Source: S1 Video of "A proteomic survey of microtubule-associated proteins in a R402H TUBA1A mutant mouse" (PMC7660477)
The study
The authors made a conditional mouse line carrying R402H, a human lissencephaly mutation in the α-tubulin gene Tuba1a. The mutant exon is expressed only after Cre recombinase removes the wild-type one. They examine brain development, the proteins that sediment with microtubules, and transport inside neurons.

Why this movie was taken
It is the control in a lysosome transport assay, to be compared with neurons that express the mutation through Emx1-Cre. The neuron is R402H/R402H without Cre, so it still makes wild-type Tuba1a. Primary cortical neurons from E18.5 embryos were grown for 3 days in culture and incubated with Lysotracker, which labels lysosomes (bright in this greyscale, single-panel movie). Trafficking was recorded in the axon, taken as the longest process, on a spinning disc microscope with a 63x water objective. One frame every 0.5 s for 3 min; playback 20 frames per second. Scale bar 10 µm. Retrograde means towards the cell body, anterograde away from it.

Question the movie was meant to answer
How do lysosomes behave along the axon of a control neuron: do they move, in which direction, how fast, and how far?

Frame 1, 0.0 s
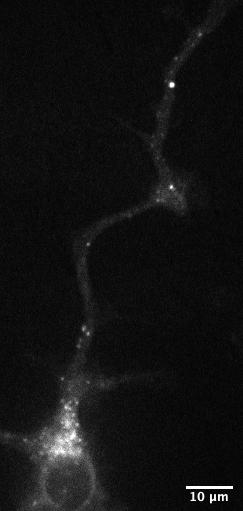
This cortical neuron, three days in culture, keeps its degradative system mostly near the nucleus and supplies a long axon by transport. Lysotracker is a weak base that collects in acidic compartments, so the puncta are lysosomes and probably some late endosomes. They pack into the cytoplasm between the dark, dye-excluding nucleus and the base of the axon, where the Golgi and centrosome probably also lie. From there the axon runs out of view with only scattered puncta, including two bright ones roughly 55 and 80 µm out, the nearer in a local widening. Their brightness could reflect larger size, stronger acidity or a tight cluster. Thinner processes also leave the soma and hold few puncta.

In other neurons, axonal microtubules point their plus ends outward; dynein carries maturing, acidifying organelles home, while kinesins carry lysosomes outward. Both motors walk on tubulin, and R402 lies in the α-tubulin region near where motors bind, so the mutation could plausibly disturb transport. This cell, without Cre, still makes wild-type Tuba1a and sets the baseline.

The sparse axon and crowded soma fit net retrograde delivery, but local production would give the same pattern. One frame cannot say which puncta are moving, paused or anchored.

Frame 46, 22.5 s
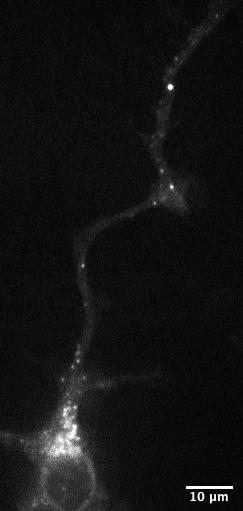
The control axon is running retrograde transport, so net delivery to the soma now has direct support. One small lysosome runs in from the distal axon to just before the local widening, about 33 µm in 22.5 s, or roughly 1.4 µm/s. That matches the mean retrograde speed of LAMP1-tagged organelles in mouse cortical axons in vivo, 1.5 µm/s (PMC9718525). It passes the outer bright punctum with little or no delay.

A second, fainter one leaves the widening at about 1 s and covers some 31 µm down to the proximal axon. It starts at about 2.5 µm/s, creeps around the bend, and pauses for about 3 s on the proximal stretch. A third sits at the bend for about 20 s while this one goes past it, then starts homeward. Pausing therefore need not mean anchoring, and a general block at the bend is unlikely; the two may have used different microtubules, or the parked one's motors were disengaged. The cluster near the axon base advances about 4–5 µm in the first 4 s, then creeps, perhaps because cargo crowds or tracks change there.

The two bright puncta barely move, perhaps tethered or unusually large. No clear anterograde run appears.

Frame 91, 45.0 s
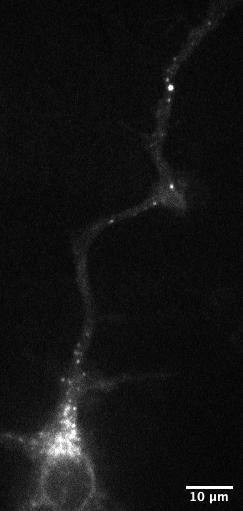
Dynein-type transport keeps feeding the soma, but it is not strictly one-way. The lysosome last seen just outside the widening passes the bright punctum there, hesitates for about 2 s, then runs some 17 µm to the bend at nearly 2 µm/s, arriving by about 37 s. It pauses for about 5 s and then turns round: from 42 s the same punctum, followed without a gap, moves about 4 µm back out at roughly 1.2 µm/s. This is an anterograde run, so kinesin on the same organelle probably took over. Vesicles carrying both motor types pause and reverse like this in a purified system, without any added regulator (PMC10662051).

The lysosome freed from the bend covers about 11 µm of proximal axon by 28–30 s and nears the queue at the axon base. There, one punctum hardly moves while another hops about 3 µm homeward, so cargoes are regulated individually.

Distally, three more head inward. The first slows beside the outer bright punctum from about 34 s and by 45 s lies on its soma side, so that stationary organelle is not sealing the axon; the second reaches the same place and slows too. The third stops about 16–17 µm farther out.

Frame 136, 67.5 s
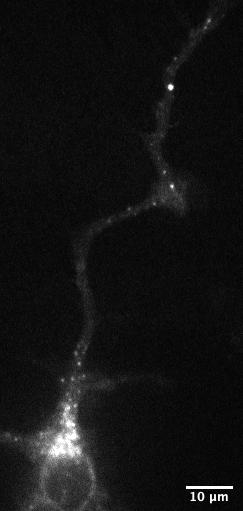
Retrograde transport still dominates in the control axon, as two lysosomes released near the outer bright punctum head inward in turn, the first just before 45 s and the second by about 51 s. Both cover the next stretch at roughly 1.5–1.8 µm/s, so motors and tracks work similarly for separate cargoes. The second stops just outside the widening from about 63 s. The leader goes through without stopping and slows a few µm beyond, and an earlier lysosome hesitated there only briefly, so the widening delays some cargo but is not an obligatory pause site.

The lysosome that reversed near the bend turns homeward again at about 46.5 s, after some 5 µm outward. It runs back to the bend at about 1.5 µm/s, pauses for about 4 s, then speeds along the straight proximal axon at up to about 2.5 µm/s and reaches the queue by about 67 s. A fainter punctum beside the queue also goes about 5 µm outward in steps by 56 s, then returns. Short outward excursions are therefore recurrent, with dynein probably regaining control each time.

The third distal arrival stays parked for over 20 s as a brighter lysosome runs in toward it from about 65 s. The bright puncta and a smaller one beside the widening stay put.

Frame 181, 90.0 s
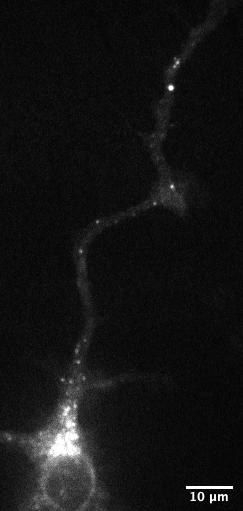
Retrograde transport continues, but a lysosome's pace depends strongly on where it is. The one held just outside the widening restarts by about 70 s, clears it by 75 s, and runs at nearly 2 µm/s toward the bend. The leader had been slower and parks near the bend from about 80 s. The two lie side by side at about 82 s before one continues around the bend, slowing to about 0.9 µm/s. Most simply the follower overtook, probably on a parallel microtubule, though they may have exchanged roles.

Distally, the bright newcomer catches up with the lysosome that had been parked there, and the parked one sets off just ahead of it at about 68 s. They travel about 7 µm together by 75 s, then slow abruptly and creep to about 5 µm outside the outer bright punctum. The shared start could be coincidence or reflect contact; the shared slowing suggests a local condition, such as crowding or track ends, rather than independent motor failure.

Two short anterograde excursions also occur: a punctum leaves the basal queue at 71 s, goes about 4–5 µm outward in 6 s, and comes partly back, and a faint one near the bend moves about 5 µm outward between 74 and 82 s, then stops. Both bright puncta stay anchored.

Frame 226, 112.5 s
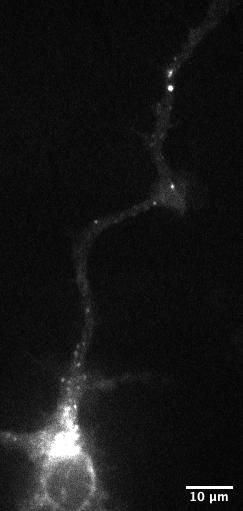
Retrograde delivery slows in this interval, and the control axon's lysosomes now spend more time pausing than running. The one that rounded the bend speeds up from about 0.6 to 1.2 µm/s, then slows and halts by about 105 s after some 11–12 µm, still 7–8 µm short of the queue at the axon base. Earlier lysosomes mostly ran quickly along this straight stretch, so the stop is more likely specific to this organelle, such as dynein detaching or kinesin opposing it, than a fixed barrier.

Its companion stays parked near the bend, now for about 30 s. Distally, the arriving pair becomes hard to resolve and creeps only about 3 µm toward the outer bright punctum, near 0.1 µm/s, which fits local crowding there. It leaves behind a fainter punctum that has held the same spot since the start of the recording; earlier lysosomes ran past that one freely, so it is an anchored organelle rather than a stalled follower, and it does not by itself obstruct traffic.

The bright puncta and basal queue hold position. In a minor process, one lysosome drifts about 1.3 µm somaward; if it is the one that earlier crept outward, its movement is back-and-forth rather than sustained anterograde transport.

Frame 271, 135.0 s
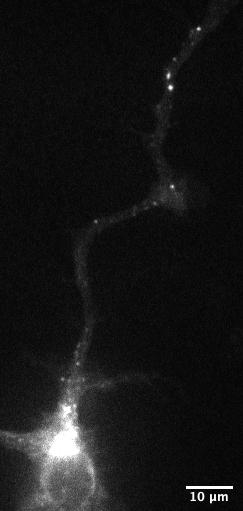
Retrograde supply continues, in short steps between long pauses. The lysosome stopped on the straight proximal axon backs outward by about 1 µm at 116 s, goes about 3 µm homeward by 120 s, holds for some 12 s, and at about 132 s sets off homeward again. A short reversal followed by homeward steps suggests that dynein and kinesin are both still attached and at times opposed, which fits an organelle-specific pause better than anchoring. The bright lysosome at the bend has not moved for about 55 s, so pauses in this control neuron can far outlast runs. A faint one parked just distal to it since about 82 s does move: between about 124 and 130 s it goes some 4 µm away from the soma, another brief anterograde run, after which a faint punctum heads back inward.

A new bright lysosome enters from the distal axon by about 122 s, waits about 5 s, then moves inward about 5 µm at roughly 0.8 µm/s, slower than most earlier runs although it is still well outside the zone where the pair stalled. There, the pair stays unresolved and advances less than 1 µm.

The basal queue stays confined; some of its puncta fade, probably from a small focus change.

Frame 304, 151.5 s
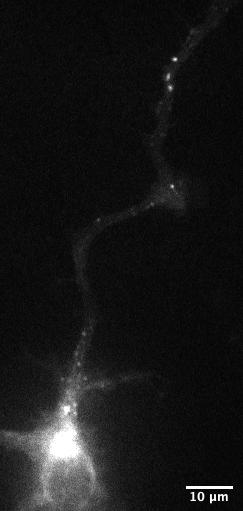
Three lysosomes move toward the soma in this interval. Distally, the bright newcomer travels about 8 µm in 16.5 s, but unevenly: steps of about 0.6–1 µm/s alternate with slower spells near 0.2 µm/s. By about 148 s it reaches the small anchored punctum that lies outside the stalled pair and barely advances further. The pair itself, about 4 µm nearer the soma, does not move. Another arrival slowing just outside the outer bright punctum strengthens the case for a local cause, such as crowding or microtubule ends; in worm motor axons most vesicle pauses fall at microtubule tips (PMC7873188). Its stuttering began farther out, however, so weak or intermittent dynein engagement probably contributes.

On the proximal axon, the lysosome that had paused completes its trip, covering about 4 µm to join the basal queue by about 142 s. From 147 s a punctum leaves the same part of the queue and moves about 2–3 µm outward, perhaps the same organelle reversing. A faint one slips past the lysosome parked at the bend and covers some 12 µm homeward by 148 s, so the bend is still passable.

The two bright puncta remain fixed, and the dimming after 150 s across the whole cell is a focus change.

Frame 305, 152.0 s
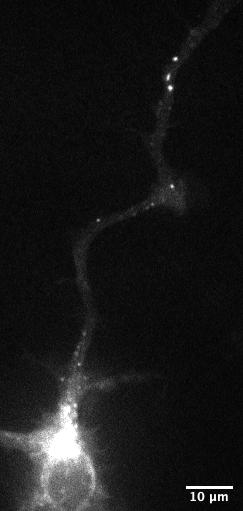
No transport step is visible in this half second. A lysosome running at the 1.4 µm/s seen earlier would advance about 0.7 µm, yet the stalled newcomer, the pair ahead of it, the two anchored puncta and the lysosome parked at the bend all hold position. So does the clearest punctum on the proximal axon.

The soma and axon base brighten abruptly, but the nuclear edge and several puncta of the basal queue sharpen at the same moment. This is most simply the focal plane returning, since lysosomes would be unlikely to acidify, or arrive in bulk, throughout the cell body within 0.5 s. It strengthens the view that the recent dimming was defocus rather than loss of acidity or departure of cargo. Puncta that now reappear at the axon base, including one along its edge next to the perinuclear mass, should therefore not be counted as new deliveries. The perinuclear lysosome store was probably there throughout.

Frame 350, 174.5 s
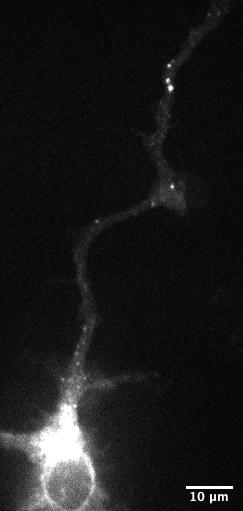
Long-range transport has almost stopped along the visible axon, and what remains is slow creep and short back-and-forth moves. The newcomer holds until about 156 s, then shuffles roughly 2 µm somaward, averaging about 0.1 µm/s with a slip back of under 1 µm near 167 s. The pair ahead of it advances about 0.5–1 µm toward the outer bright punctum and looks more compact. Cargo is therefore bunching rather than frozen. Dynein probably still pulls against crowding or poor track continuity, although clustering of organelles that contact each other would look similar.

On the proximal axon, a lysosome just outside the basal queue goes about 3 µm homeward between 158 and 162 s. From about 167 s one comes back out by some 3–4 µm at roughly 1 µm/s and pauses, most simply the same organelle, so kinesin-type and dynein-type motion probably alternate on it. The lysosome at the bend has now stayed within about 1 µm for some 90 s. A faint arrival enters the distal axon at about 159 s and parks after about 2 µm.

The perinuclear signal widens in the first 2 s as focus settles, then keeps rising at steady sharpness. Gradual dye build-up probably contributes, as no stream of cargo entered from the axon.

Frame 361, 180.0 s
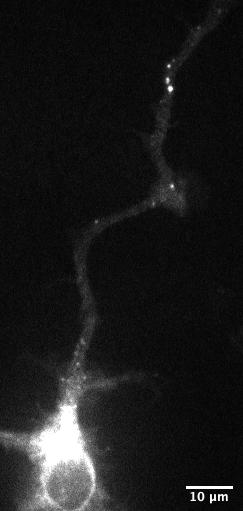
The control axon ends the recording with retrograde transport reduced but not stopped. A second faint lysosome enters distally and reaches the one parked there at about 174.5 s, and one of the two then moves about 4 µm somaward, at about 0.75 µm/s, while the other stays. That is half the speed of the early runs and similar to the last newcomer. On the proximal axon, the lysosome that had gone outward hops about 3 µm homeward within 2 s and rejoins the edge of the basal queue.

The cargo bunched at the outer bright punctum, the lysosome near the bend and the punctum at the widening all hold position, so local hold-ups persist while tracks farther out still carry cargo.

Over 3 min, this control shows a clear retrograde bias, with runs of up to about 30–40 µm at roughly 1.3–2.5 µm/s in the first 80 s, slower ones later, and pauses from seconds to over 90 s. Anterograde motion is real but short: repeated excursions of about 3–5 µm, most followed by a return toward the soma. One neuron cannot show whether the late slowing is normal fluctuation or an effect of imaging.

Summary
This control neuron concentrates acidic organelles between its nucleus and axon base and keeps few in the axon. In other neurons dynein carries such organelles homeward and kinesins carry them outward; the motors are inferred here. From 0 to about 80 s, separate lysosomes ran somaward at roughly 1.3–2.5 µm/s, one covering about 37 µm in 25 s without a stop. Several paused near the outer anchored punctum, at the widening or at the bend, then resumed. One reversed at the bend for about 5 µm at 42–46.5 s before going home, and other short outward excursions followed near the bend and at the edge of the basal queue.

From about 80 s pausing prevailed: one lysosome stayed near the bend to the end, and arrivals bunched outside the outer anchored punctum. Short or slow trips continued: one lysosome reached the basal queue by 142 s, and a late arrival moved at about 0.75 µm/s after 174.5 s. Perinuclear Lysotracker signal rose through much of the recording. The dip at 150.5–151.5 s and the step at 152 s are focus changes, but they do not explain the longer rise, and few arrivals were seen, so delivery is unlikely to account for it.

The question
Largely answered for this one axon. Lysosomes move, predominantly retrograde, in runs of up to about 30–40 µm at about 1.3–2.5 µm/s, with slower stretches of 0.1–0.9 µm/s and pauses from seconds to over 90 s. The clearest evidence is 0–25 s (long run), 51–60 s (two successive inward runs) and 70–82 s (restart past the widening). The frames at 112.5, 152 and 180 s show the stationary organelles. Anterograde motion is established but brief: outward excursions of about 3–5 µm at 0.6–1.2 µm/s occurred at 42–46.5, 49–56, 71–77, 74–82, 124–130, 147–152 and 167–172 s, most followed by a return. No sustained anterograde run was seen, though dim cargo may be missed. Run lengths are minimal where cargo left view or identity was lost. One neuron cannot set a population baseline or show any effect of R402H.

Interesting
1. Lysosomes repeatedly slow just outside the outer anchored punctum: two slowed there for several seconds at 33–51 s, a pair stalled from 75 s, and a later one joined them by 148 s, while the first lysosome passed freely. The bend is a second recurrent pause zone; the widening clearly held only one. Splayed or ending microtubules, crowding or organelle contacts could cause this. In worm motor axons most vesicle pauses fall at microtubule tips (PMC7873188). Recurrence is well supported, the cause is not. Imaging EB3 comets and tubulin with lysosomes, then correlative electron microscopy, would test it.

2. Perinuclear and nuclear-region signal climbs between 67.5, 112.5 and 180 s while transport slows. The companion recording of a mutant neuron also brightens steadily in the soma, so dye uptake or an effect of imaging is more likely than an event peculiar to this cell; leakage from lysosomes or light stress remains possible. The rise is clear; any link to slowing is speculative. Vary light dose, take z-stacks, and add a LAMP1 reporter and a galectin-3 damage reporter.

3. A parked distal lysosome set off at about 68 s just as a brighter one reached it, and the two travelled together; near 175 s, one of a parked lysosome and a newcomer left as they met. Contact might restart stalled cargo, but two coincidences are weak evidence. Two-colour labelling of organelles and dynein in many axons would test it. The bright puncta, by contrast, stayed fixed while others passed, and are probably tethered; syntaphilin or ER-contact markers could show how.

